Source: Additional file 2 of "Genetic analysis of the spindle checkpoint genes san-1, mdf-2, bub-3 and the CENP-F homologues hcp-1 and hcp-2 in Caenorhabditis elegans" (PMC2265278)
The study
The authors combine a deletion of the spindle checkpoint gene san-1 (MAD3 homologue) with RNAi by feeding against other checkpoint or kinetochore genes in C. elegans, and examine viability, development and mitosis.

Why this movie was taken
It follows mitosis live, to complement antibody staining of fixed embryos. It shows one young san-1(ok1580) embryo with hcp-1 (CENP-F homologue) knocked down by RNAi, dissected from an adult and placed on an agarose pad. Histone H2B::GFP marks chromosomes and gamma-tubulin (TBG-1)::GFP marks the centrioles (spindle poles); both are GFP, so they appear in the same greyscale channel. Single panel, spinning disc confocal. The printed clock runs from 0 to 433 s over 434 frames, so about 1 s per frame. Scale, and whether frames are single planes or projections, are not stated. No control embryo is shown in this file.

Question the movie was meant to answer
How do the chromosomes of individual blastomeres behave during mitosis in a living embryo lacking san-1 and depleted of hcp-1?

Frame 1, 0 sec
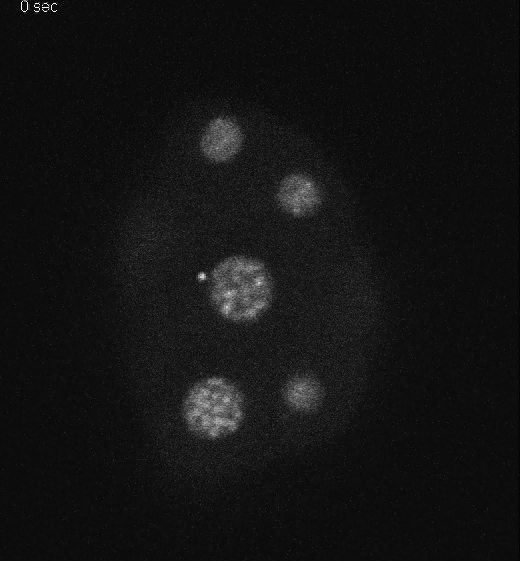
This young embryo's blastomeres divide rapidly and out of step with one another, building their spindles from two centrosomes apiece. H2B::GFP reports the chromatin, and TBG-1::GFP marks the centrosomes that nucleate spindle microtubules. Worm chromosomes are holocentric, so kinetochores form along their whole length, and sister chromatids must attach to opposite poles before they separate. Normally, SAN-1 helps the spindle checkpoint restrain the anaphase-promoting complex while kinetochores remain unattached. HCP-1 acts at the kinetochore; in other work, it and the partly redundant HCP-2 bring in the CLASP protein CLS-2, which promotes microtubule growth there. Without san-1 and with HCP-1 depleted, attachment errors could become more likely just as the delay that allows correction is lost; the test is whether chromosomes align and separate cleanly.

At time zero, five nuclei are visible, all still rounded and none with a metaphase plate. The two largest, the central one and one near an end of the embryo, hold coarse, clumped chromatin, so they are probably in early prophase. The three smaller nuclei look more even, suggesting interphase, although a section off their centres would also make them look small and smooth. One centrosome sits beside the central nucleus; its partner probably lies out of focus. No defect is evident yet.

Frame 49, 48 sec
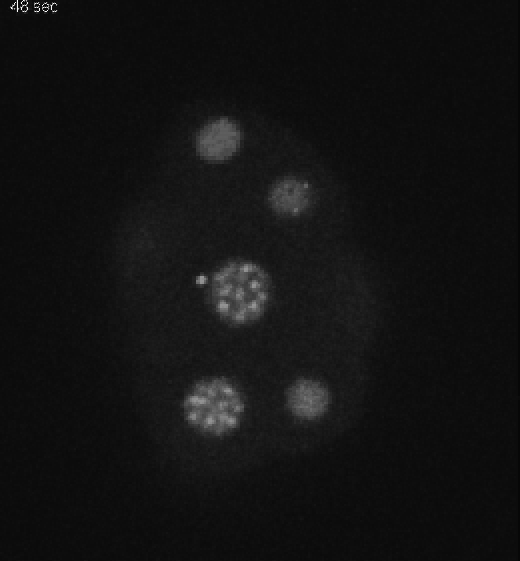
The two large nuclei are progressing through prophase, packing their chromosomes into compact bodies before the spindle can capture them. In the central nucleus, the H2B::GFP network of clumps and short strands resolves over these 48 seconds into separate bright bodies with darker nucleoplasm between them. The large nucleus near the end of the embryo follows the same course slightly behind, which supports the earlier prophase reading. Condensin probably drives this compaction, as it does in other *C. elegans* work, so condensation appears to proceed without SAN-1 and with HCP-1 depleted.

Both nuclei keep a smooth, round outline, so their envelopes probably still keep most spindle microtubules away from the chromosomes. The checkpoint has therefore not yet been tested. The central nucleus's centrosome stays beside it, with no clear lasting gain in TBG-1::GFP. The smaller nuclei remain mostly even, consistent with interphase; the slight enlargement of one beside the end nucleus could be growth or a focus shift.

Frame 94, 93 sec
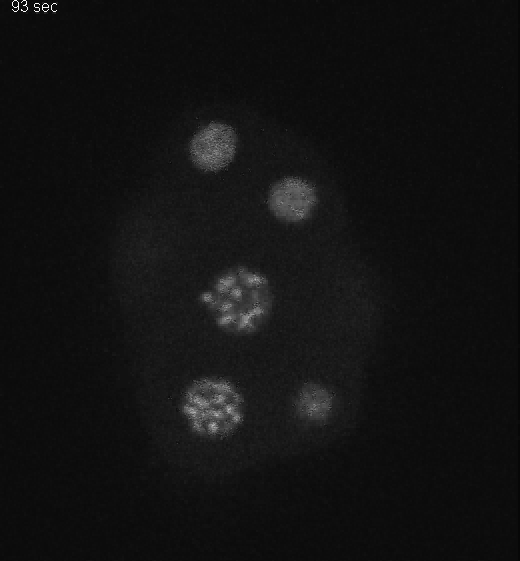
The central nucleus is moving into late prophase, still condensing its chromosomes before the spindle can reach them. Its H2B::GFP bodies have become fewer, thicker and partly rod-like, with wider gaps between them. A faint histone haze still fills a round outline, probably unincorporated H2B::GFP held in by an envelope that has not broken down. The end nucleus keeps a finer, more crowded pattern, so it still lags. Neither has begun to congress its chromosomes, so the checkpoint remains untested.

The central nucleus's centrosome comes to lie against the nuclear edge. Its TBG-1::GFP stays about as bright as before until roughly 75 seconds, then falls by about 40% as it meets the nucleus, so it is probably shifting around the nuclear surface and out of focus rather than losing gamma-tubulin. In other work, dynein at the envelope holds centrosomes there.

Of the smaller nuclei, one in the opposite half enlarges, perhaps through interphase growth. The one beside the end nucleus shrinks and dims, suggesting its earlier enlargement was a focus effect.

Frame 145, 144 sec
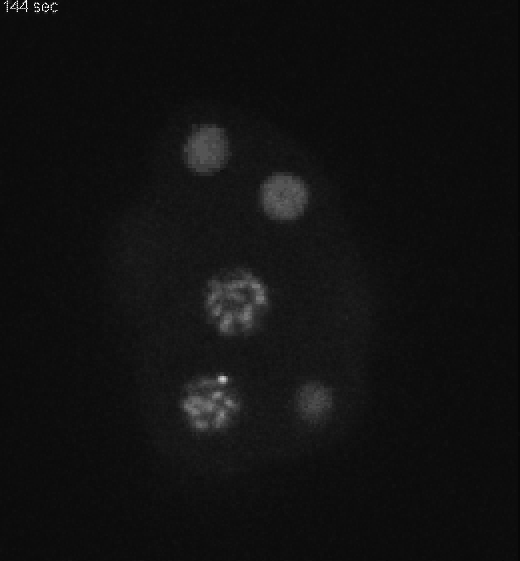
Both large nuclei remain in prophase, and the central one is shaping its chromosomes into elongated rods without yet gathering them on a spindle. Its H2B::GFP bodies lengthen from about 118 seconds, and many lie along the nuclear rim around a darker interior. Envelope tethering probably helps hold them there, though a shifted focal plane could also change the pattern. The rounded outline suggests that nuclear envelope breakdown has not clearly occurred, so the checkpoint is still untested.

The central nucleus's centrosome stays visible to about 110 seconds and is gone by 118, probably out of the plane. A centrosome of the end nucleus appears by 127 seconds and stays bright at the edge facing the central nucleus. TBG-1 is known to accumulate as centrosomes mature in prophase, but so sudden an appearance points to movement into focus. The end nucleus's chromatin coarsens too, so its lag is now less obvious. The smaller nuclei stay even, consistent with interphase.

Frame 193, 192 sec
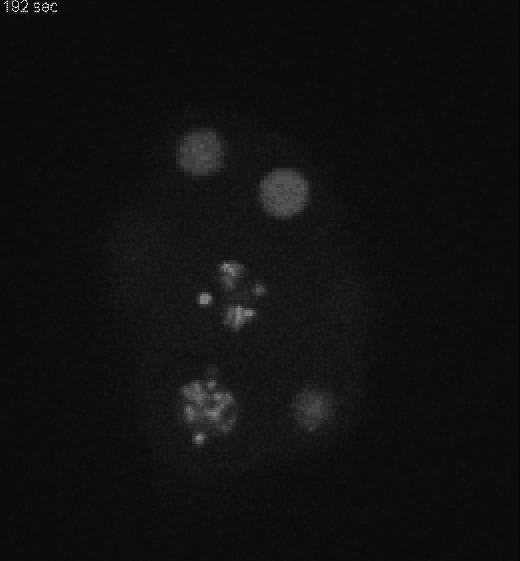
The central cell has entered prometaphase, and its spindle is now gathering chromosomes. The free histone haze between its rods starts to fade around 150 seconds, is about half gone by 160 and has nearly vanished by 185, while the end nucleus keeps its haze until at least 180 seconds, so this is unlikely to be a focus change. The envelope therefore probably became permeable progressively over those 30 seconds, letting histone out and microtubules in; the rods keep their rounded arrangement until about 170 seconds, then lose it. In other *C. elegans* work, the envelope opens first near the centrosomes. A TBG-1::GFP pole stands beside the chromosomes from about 170 seconds, with a fainter spot opposite by about 180 that could be its partner or an uncongressed chromosome.

By 192 seconds most chromosomes form two clusters across this presumed spindle axis, with a gap between. They are probably parts of an incomplete plate, not separating sisters, which would move toward the poles. The checkpoint now matters here, but no defect is clear.

The end cell remains in late prophase, its chromosomes still within a rounded outline. Its second centrosome appears by 160 seconds nearly opposite the first, so the poles have already separated. The smaller nuclei remain consistent with interphase.

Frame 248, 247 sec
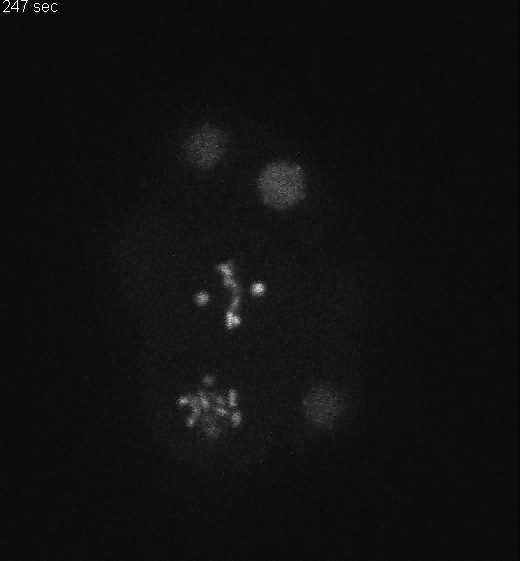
The central cell has aligned most of its chromosomes into a metaphase-like plate. Its two clusters draw closer to the midline and become joined by a thin H2B::GFP link by about 210 seconds, then form a continuous but bent band midway between two TBG-1::GFP poles. The once-faint spot opposite the first pole is now clearly its partner. Balanced microtubule forces from both poles probably hold the plate there, so enough bipolar attachment has formed despite the missing SAN-1 and depleted HCP-1. In zygotes depleted of both HCP-1 and HCP-2, chromosomes do not congress and sisters move together to one pole (PMC6303103), so HCP-2 is probably compensating here. The plate's heavy ends and thin middle could be incomplete alignment, or chromosomes arranged around the spindle's rim and cut by the optical section. No sisters have separated about 85 seconds after the envelope became permeable.

The end cell enters prometaphase: the histone haze between its rods begins to fall around 210 seconds, is about half gone by 230 and largely gone by 247, leaving scattered rods, so it lags by roughly 65–70 seconds. Faint round spots on either side are probably its poles, slightly out of focus. The smaller nuclei remain consistent with interphase.

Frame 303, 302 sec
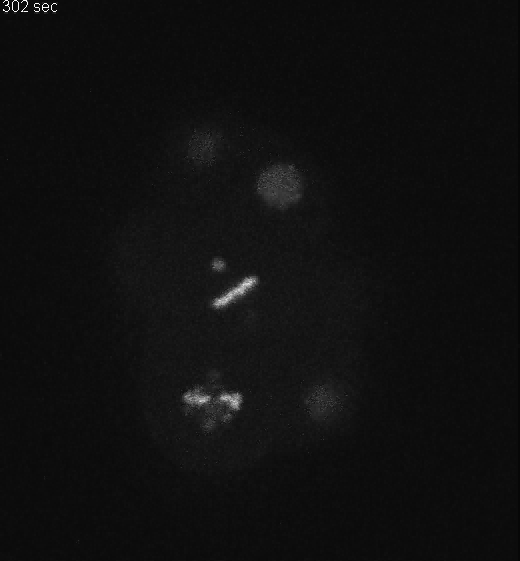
The central cell completes chromosome alignment and rotates its spindle. Its bent H2B::GFP band straightens by about 275 seconds and is a compact bar by 302, so the earlier unevenness was transient or a sectioning effect. A small projection at one end of the plate, on the visible pole's side, is the last to join, disappearing into the bar by about 296 seconds. The plate and one pole turn together by roughly 50–60 degrees, probably through cortical dynein pulling on astral microtubules. The other pole fades after about 270 seconds, probably tilting out of the plane. The pole-to-plate distance barely changes and no sisters part, so anaphase has not begun about 140 seconds after the envelope became permeable. No stray chromosomes are evident in this section by 302 seconds.

The end cell is congressing: its scattered rods gather into two clusters across the spindle, resembling the central cell's earlier arrangement. Faint spots on either side are probably its unfocused poles. Roughly 70 seconds after its own envelope opened, fainter chromatin remains off the clusters and a gap persists, whereas the central cell's clusters were already joined about 50 seconds after its envelope opened, so alignment may be slower here, but focus could contribute.

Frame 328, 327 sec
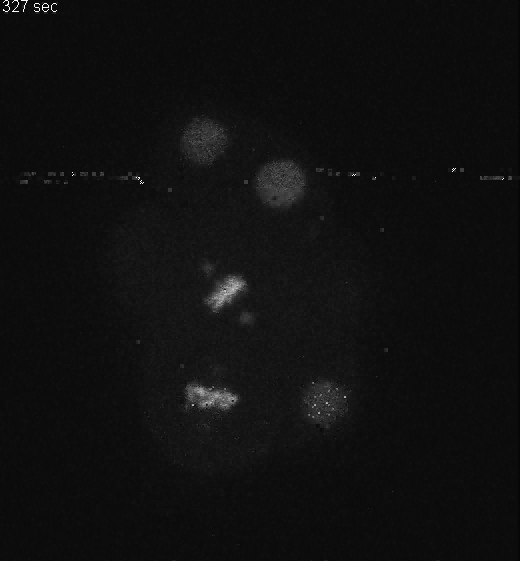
The end cell finishes gathering most of its chromosomes, while the central cell holds a metaphase-like plate on a rocking spindle. In the end cell, the gap between the two clusters closes by about 306–310 seconds, and a last H2B::GFP projection on the side away from the visible pole merges by 319. Kinetochore attachments there have probably become largely bipolar, roughly 90 seconds after its envelope opened. Its band stays thick and ragged, so alignment may be incomplete, or the plate may be tilted.

The central plate tips one way by about 14 degrees until about 314 seconds and then back by about 20, probably under uneven astral pulling. It shortens by about a quarter and thickens by about half, and one end begins to fork by about 322 seconds. This could be a tilted plate or the first loosening of sisters; the fork comes before the focal plane shifts at 325 seconds, so that shift did not create it. No clear gap divides the plate, and its poles sit about as far from it as before, so anaphase is not established about 165 seconds after the envelope opened. Its second pole reappears at 325–327 seconds as the first dims; the smaller nuclei brighten over the same seconds, indicating a focus shift rather than growth.

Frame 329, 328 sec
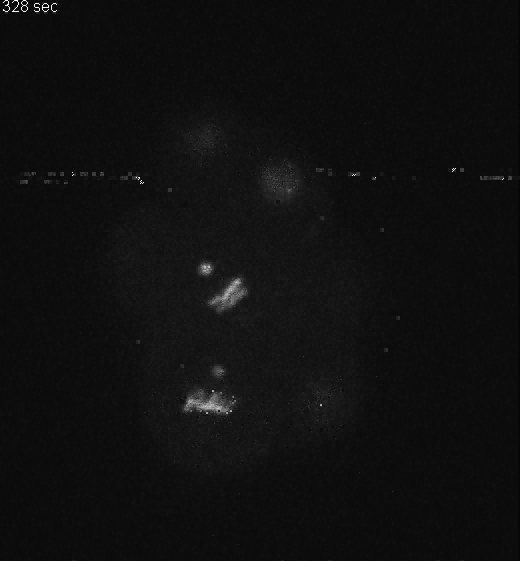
The central cell may be starting to part its sister chromatids, but this one-second step does not establish it. Its H2B::GFP plate now resolves into two closely parallel bars lying across the spindle axis, as early anaphase sisters would. The bar facing the visible pole is sharper, which fits a tilted spindle. However, the smaller nuclei dim together and the central poles swap visibility, so the focal plane has jumped, and the jump could expose two layers of a tilted plate. The visible pole has not clearly moved away from the chromosomes. A gap that keeps widening would show that separase has cut cohesin.

The end cell still looks to be in prometaphase or early metaphase. Its chromatin forms a bright line with ragged projections toward a newly focused TBG-1::GFP pole. Some chromosomes are probably not fully aligned, supporting the earlier doubt about its plate, though tilt could give the same shape.

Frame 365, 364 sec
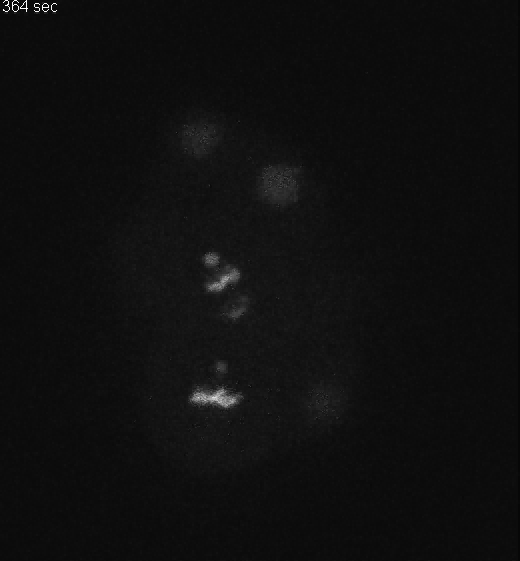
The central cell is in anaphase, pulling its sister chromatids apart. The two H2B::GFP bars seen at 328 seconds are distinct by 334, and their spacing more than doubles by 364 at a fairly steady pace. That settles the earlier doubt: those bars were separating sisters, so separase has probably cut cohesin, about 165 seconds after the envelope became permeable. The nearer set also moves about a fifth closer to its TBG-1::GFP pole, consistent with chromosome-to-pole movement (anaphase A), whose share of segregation grows over the early divisions of normal *C. elegans* embryos (PMC12621997); spindle tilt could exaggerate it here. The other set bends into a crescent whose ends trail toward its sisters, then fades, probably moving out of focus. No bridge or lagging chromosome is evident between the sets, but one section could miss one.

The end cell pulls its projecting chromosomes into a tighter, still uneven plate by about 340 seconds, so the earlier misalignment was at least partly corrected or was a tilt effect. Its sisters have not separated about 135 seconds after its envelope opened, so it still lags behind the central cell.

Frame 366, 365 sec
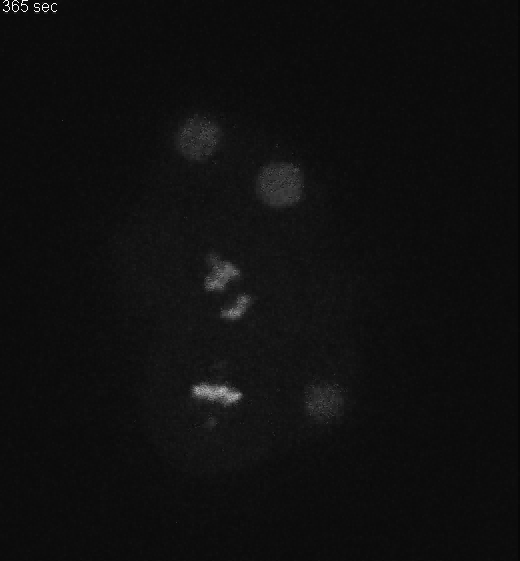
The central cell remains in anaphase, and a one-second focus jump now shows both of its sister sets together. The small interphase nuclei sharpen and enlarge at the same moment, so the plane moved rather than the biology. The far set reappears as a compact, slightly curved H2B::GFP bar parallel to its sisters, confirming that its fading was a focus effect. The gap between the sets stays dark, with no bridge or lagging chromosome in this second plane, which strengthens the case for clean separation despite the missing SAN-1 and depleted HCP-1. The nearer set looks broader, with a faint projection that is probably its defocused TBG-1::GFP pole rather than a stray chromosome.

The end cell is still in metaphase: its chromosomes form a straighter, more even plate here, so some of the earlier raggedness was probably tilt. One pole dims as its partner appears at a similar distance on the opposite side, placing the plate midway between them, as balanced bipolar attachment would.

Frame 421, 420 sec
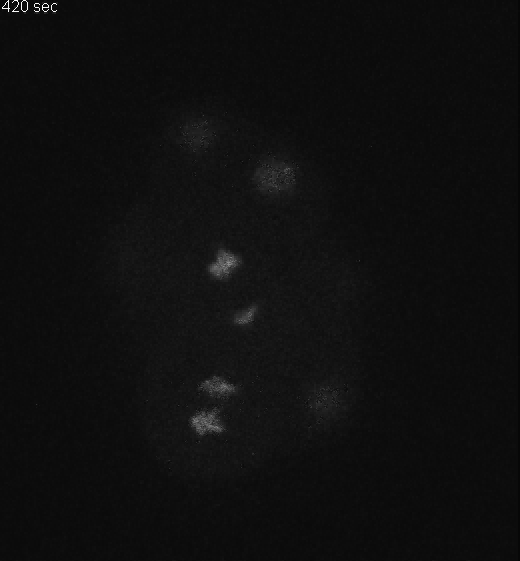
The end cell enters anaphase, and its sister chromatids do not part cleanly. Until about 383 seconds, its plate and visible TBG-1::GFP pole shift together toward the embryo's end, so cortical forces are probably moving the whole spindle. From about 387 seconds, roughly 160 seconds after its envelope opened, the plate's ends flare apart while its middle stays joined, giving an X shape by about 393. By 402 seconds two H2B::GFP sets are linked by a chromatin strand. The strand thins as the sets separate, and by about 411 most of it is a projection from the set nearer the embryo's end, pointing at its sisters. A faint signal still spans the gap through 419; at 420 it dips, but the projection remains.

This is the movie's first visible candidate defect. Merotelic attachments, with one chromatid held by both poles, could cause it, as could incompletely untangled sisters. In other work, HCP-1 and HCP-2 recruit the dynein cofactor NUD-2 to kinetochores, and embryos lacking NUD-2 show bridges of this kind, attributed to merotely, far more often once the checkpoint is also removed (PMC5818066). Without a control, this one strand cannot be pinned on losing SAN-1 and HCP-1.

The central cell's sister sets keep separating until about 388 seconds, then slow sharply and stay compact, suggesting late anaphase. Their gap remains clear.

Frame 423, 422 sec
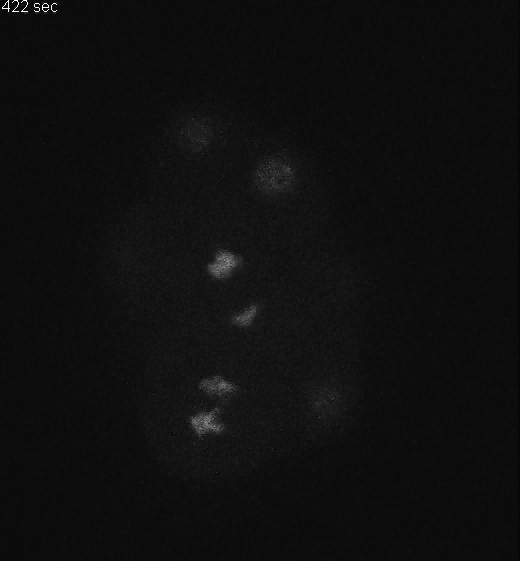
The end cell remains in anaphase, and its sister chromatids still do not look free of one another. The two sets hold the same spacing over these two seconds. The H2B::GFP projection from the set nearer the embryo's end still points toward its sisters, and the faint signal spanning the gap is stronger again at 421 seconds than at 420, then weaker at 422. That flicker is within frame-to-frame noise, so the strand is neither growing nor resolving; it is dim and probably partly out of focus. Trailing chromosome arms would look similar.

The central cell shows no measurable further separation, as expected over so short an interval in late anaphase. Its two sets stay compact, and the gap between them is as dark as the cytoplasm in the same frames, so the possible defect remains confined to the end cell.

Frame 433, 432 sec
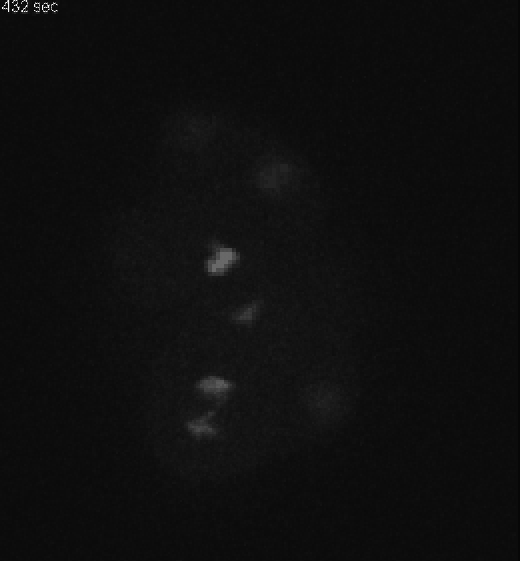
The end cell is still pulling its sister sets apart, but chromatin remains stretched between them about 45 seconds after they began to part. From 427 seconds the link is clearest: a thin H2B::GFP strand runs from the projection on the set nearer the embryo's end toward its sisters, and it persists through 432 as the sets move roughly a sixth farther apart. The small nuclei brighten at 423–424 seconds and then drop below their earlier level from 425, as the two sister sets swap brightness, so the focal plane has shifted, which probably brought the strand into better view.

The strand is probably a chromosome pulled toward both poles through merotelic attachment, or sisters still entangled. It fades near the other set, so a trailing arm remains possible. Without SAN-1, anaphase may have started before errors were corrected, but this embryo alone cannot show that.

The central cell's sets remain compact, with a clear gap and little further separation. The faint projection on the poleward side of its nearer set is probably its defocused centrosome.

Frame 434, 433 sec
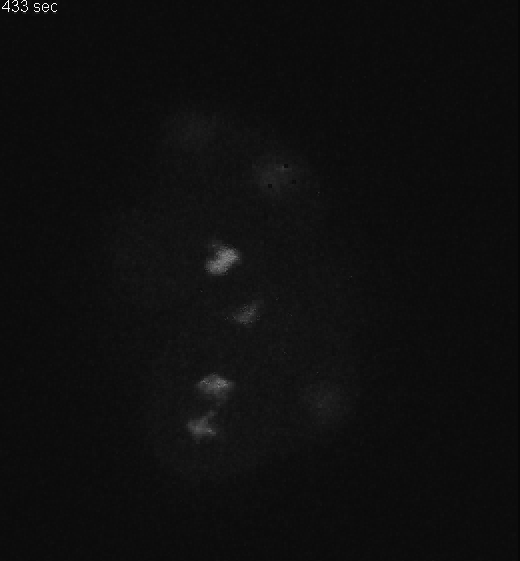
The end cell finishes the movie with its sister sets still apparently linked by chromatin, and nothing measurable moves in this last second. The H2B::GFP strand still rises from the set nearer the embryo's end, and a faint extension from the other set points toward it, as it already did at 432 seconds. Chromatin reaching inward from both sides fits a stretched bridge better than a single trailing arm, although paired trailing sister arms remain possible. The finer grain of this frame is an image-encoding change, not chromatin decondensing.

The central cell's sets stay compact, with a dark gap between them. The two blastomeres therefore differ: one separated its sisters without a visible bridge, while the other probably did not, so any segregation error here is not uniform. The recording stops before nuclei reform, leaving unknown whether the strand resolves, breaks or is trapped by cytokinesis.

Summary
Blastomeres condense their chromosomes, open the nuclear envelope, attach sister chromatids to opposite spindle poles, then cut cohesin and pull the sisters apart. Normally SAN-1 helps delay that cut while kinetochores remain unattached, and HCP-1 supports microtubule growth at kinetochores. Here, H2B::GFP follows two large nuclei from prophase (0 s), while three smaller nuclei remain apparently in interphase.

The central cell's envelope probably became permeable gradually between about 150 and 185 s, with half the free histone gone by 160 s. Its chromosomes gathered into two clusters by 192 s, a bent band by 247 s and a compact plate by 302 s, as the spindle rotated. Its sisters parted around 322–334 s and kept a clear gap between them.

The end cell lagged by about 65 s. Its free histone escaped between about 210 and 250 s, and it formed a ragged plate by 327 s that became tighter and more even by 365 s. Its sisters began parting at about 387 s, with chromatin still apparently stretched between them at 433 s.

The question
The movie answers this partly. Both blastomeres condensed, aligned most of their chromosomes and entered anaphase, so these steps can proceed without SAN-1 when HCP-1 is depleted. Zygotes depleted of both HCP-1 and HCP-2 fail to congress (PMC6303103), so HCP-2 probably still works here. Their segregation differed. The central cell separated its sisters without a visible bridge (334–433 s). The end cell's plate split at its ends first (from 387 s), showed a linking strand by 402 s, and kept a thinning link or projection through to 433 s, seen best after 427 s. That is probably a bridge or lagging chromosome, though trailing arms remain possible. Focus shifts could hide or expose chromatin. With two divisions, no control and no telophase, the movie cannot establish how often this happens, its cause or its outcome.

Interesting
First, both cells began anaphase roughly 160 s after their envelopes opened, although the end cell's plate looked less regular. Elsewhere, breakdown to anaphase takes about 143 s in control cells at the 16–32-cell stage and 135 s after MAD-1 and MAD-2 depletion (PMC5818066), so the times here are not obviously short; stage, temperature and definition may differ. A cell-cycle timer, rather than attachment quality, may set anaphase onset when the checkpoint is weakened. Confidence is low with two cells. Timing many control, single-loss and combined-loss embryos, with and without nocodazole, would test this.

Second, the end cell's plate split at its ends while its middle stayed joined, and the link lasted about 45 s. HCP-1 and HCP-2 together recruit NUD-2, which supports kinetochore dynein; in 16–32-cell embryos lacking NUD-2, removing the checkpoint raised lagging anaphase chromatin from 10% to 41% (PMC5818066). Partial loss of that pathway, giving merotelic attachment along holocentric chromosomes, is one guess; incomplete untangling of sisters is another. I am fairly confident that chromatin extended between the sets, but not of the cause. Fast z-stacks with kinetochore, NUD-2 and microtubule markers, plus partial topoisomerase II or condensin depletion for comparison, could separate these.

Third, the central cell's spindle turned about 50–60 degrees between 247 and 302 s, at metaphase. Cortical dynein may be setting its division axis. The turn is fairly certain, the mechanism a guess. Identifying the cell by lineage and depleting GPR-1/2 or LIN-5 would test it.

